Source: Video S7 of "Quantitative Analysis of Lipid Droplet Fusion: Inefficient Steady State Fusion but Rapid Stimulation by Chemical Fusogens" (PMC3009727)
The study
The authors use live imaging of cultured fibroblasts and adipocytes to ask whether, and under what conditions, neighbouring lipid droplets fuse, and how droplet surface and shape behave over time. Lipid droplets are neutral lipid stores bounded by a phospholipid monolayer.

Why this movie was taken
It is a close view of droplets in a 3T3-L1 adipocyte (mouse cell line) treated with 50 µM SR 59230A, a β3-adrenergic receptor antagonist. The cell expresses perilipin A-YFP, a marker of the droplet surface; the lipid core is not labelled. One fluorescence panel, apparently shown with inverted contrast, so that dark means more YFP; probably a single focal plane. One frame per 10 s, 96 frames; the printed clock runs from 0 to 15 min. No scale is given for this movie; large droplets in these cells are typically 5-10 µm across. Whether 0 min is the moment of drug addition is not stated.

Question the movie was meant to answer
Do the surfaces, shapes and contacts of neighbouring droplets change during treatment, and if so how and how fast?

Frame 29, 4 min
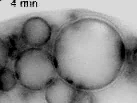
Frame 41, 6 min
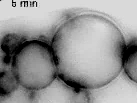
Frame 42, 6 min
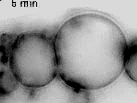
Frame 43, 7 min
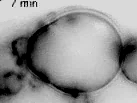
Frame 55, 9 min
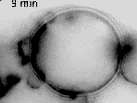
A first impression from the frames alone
Donor coat has two fates: it joins the recipient as a cap early, and stays outside as a compact mass late. Frames show: up to 7 min, each probable donor disappears and the recipient gains a dense perilipin cap at the entry side (by frames 22, 33, 36 and 43). From about 10 min, small droplets lose their pale centres but a dense perilipin mass remains outside the large droplet (frames 64, 77, 93), and no comparable new cap appears on its rim. Established: complete fusion should join both monolayers, whereas a narrow connection can pass core lipid alone. Inference: the mode may shift from full monolayer merger to emptying of the core with the coat excluded, perhaps because the recipient's surface is already crowded. The background does not predict two outcomes in one cell.

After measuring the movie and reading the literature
One swallowed fat droplet may leave its coat
In one drug-treated fat cell, three of four droplet mergers with an identifiable entry side left a dark protein patch on the growing droplet, while in the fourth the droplet grew by about a fifth, no new patch formed, and a dense lump of coat protein, possibly the swallowed droplet's coat, appeared beside it.

A fat droplet in a drug-treated adipocyte swallows its neighbours. Where does each neighbour's perilipin coat go? The decisive tests, a lipid label, z-sections and unsaturated coat intensity, cannot be run on this movie. Coat exclusion is therefore untested, and what follows is geometry.

I measured the large droplet's outline in every frame. It grows in five abrupt steps, four with an identifiable entry side. Three of those four, at frames 21, 33 and 43, gain a dark perilipin cap there. The early half is confirmed, and it is essentially the source paper's result: dense perilipin at fusion sites, perhaps flaps of excess membrane. Even here the rule is not clean, because at frame 21 darkness outside the rim rises too.

The late half rests on one of four. At frame 77 the right-hand neighbour vanishes, the recipient gains about 20% in volume, and a saturated disc of radius 12 px appears near the neighbour's old centre, clear of the rim. No new cap forms. These changes are seen; that the disc is the donor's discarded coat is inferred.

Several measurements count against it. The neighbour is cut by the frame edge, and its fitted radius is 22 px or 16 px depending on the frames averaged; the smaller value gives only about a third of the volume gained. The right rim pales by 21 units, but top and left rims pale by about 10. A box over the top rim shifts 0.95 px, although two left-side boxes shift 0.4 px or less, which argues against a stage jump. Another dense droplet moving into view remains a serious rival, and Fig 4A, the same cell, still shows a black mass at that edge at 51 min without settling its identity.

The other late examples fail. Frames 64 and 93 show one left-hand object. Its supposed emptying gives a recipient step of 0.24 px, against 0.23 px in magnitude elsewhere, and unchanged total darkness. As signal fades it appears as a ring with a paler middle, so it may still hold lipid.

The switch in time is contradicted: dense material lies outside the rim at frames 33, 43 and 45. Crowding cannot be tested through bleaching and clipping.

By eye, 0 of 3 other perilipin movies show a clear detached residue. Fig 3C shows a dense hemisphere before a cap, a plausible intermediate. Cidec-mediated core transfer without coat mixing is known, but takes hours.

Verdict: caps are common and known; one possible expelled coat; no demonstrated switch.

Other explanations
1. Another dense droplet or mass came into view at 77. FOR: cut by the frame edge; interior lightens slightly near the edge by 88-96; Fig 4A at 51 min still has a black mass at the right edge beside another small droplet. AGAINST: appears in the same frame and near the donor centre. About 30%.
2. Partial emptying: disc is the shrunken donor. FOR: disc r 12 against donor 16-22. AGAINST: gain equals or exceeds the donor estimate. About 12%.
3. Coat joined the recipient above or below the plane. FOR: single plane. AGAINST: three earlier mergers left in-plane caps. About 5%.
4. Stage or focus jump at 77. FOR: a box over the growing top rim shifts 0.95 px. AGAINST: two left-side boxes shift 0.4 px or less. About 3%.
For the left mass separately: a small hollow or intact droplet masked by clipping or reshaped, about 70%.
Crowding or time switch (first reader): contradicted in timing by frames 33-45; crowding not measurable. Under 5%.

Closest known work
Nearest: PMC3009727 (source, opened): same drug, marker and cell; dense perilipin at fusion sites and surplus surface. What is left as new is only a possible dense coat body separated from the recipient, in one event.
PMC9989828 (Cidec interfaces, opened by passages): core moves through largely intact monolayers, and it cites work that Cidec rarely moves to the second droplet. Differs: median transfer 1-18 cubic micrometres per hour, gradual, Cidec rather than perilipin, no drug.
PMC5678101 (opened by passages): perilipin 1 domains on single droplets; no fusion.
Not opened, abstracts only: PMC3237475 (FSP27), PMC4755750 (CIDEA), PMC12692553 (protein-free coalescence).

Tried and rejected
Coat budget at 64 and 77: rejected, since saturation in the right strip jumps 3% to 13% and signal fades. Left-mass emptying: recipient step no larger than the sliding comparison allows. S7 located inside S8: best correlation 0.67 at the smallest scale tried, so no match found. Early-to-late switch: contradicted by external masses at 33-45. Crowding: not measurable. S8, S6 and S5 by eye: clumps and patches, no clear detached residue. The rim fit lags at frames 43-44, so that event uses later frames.

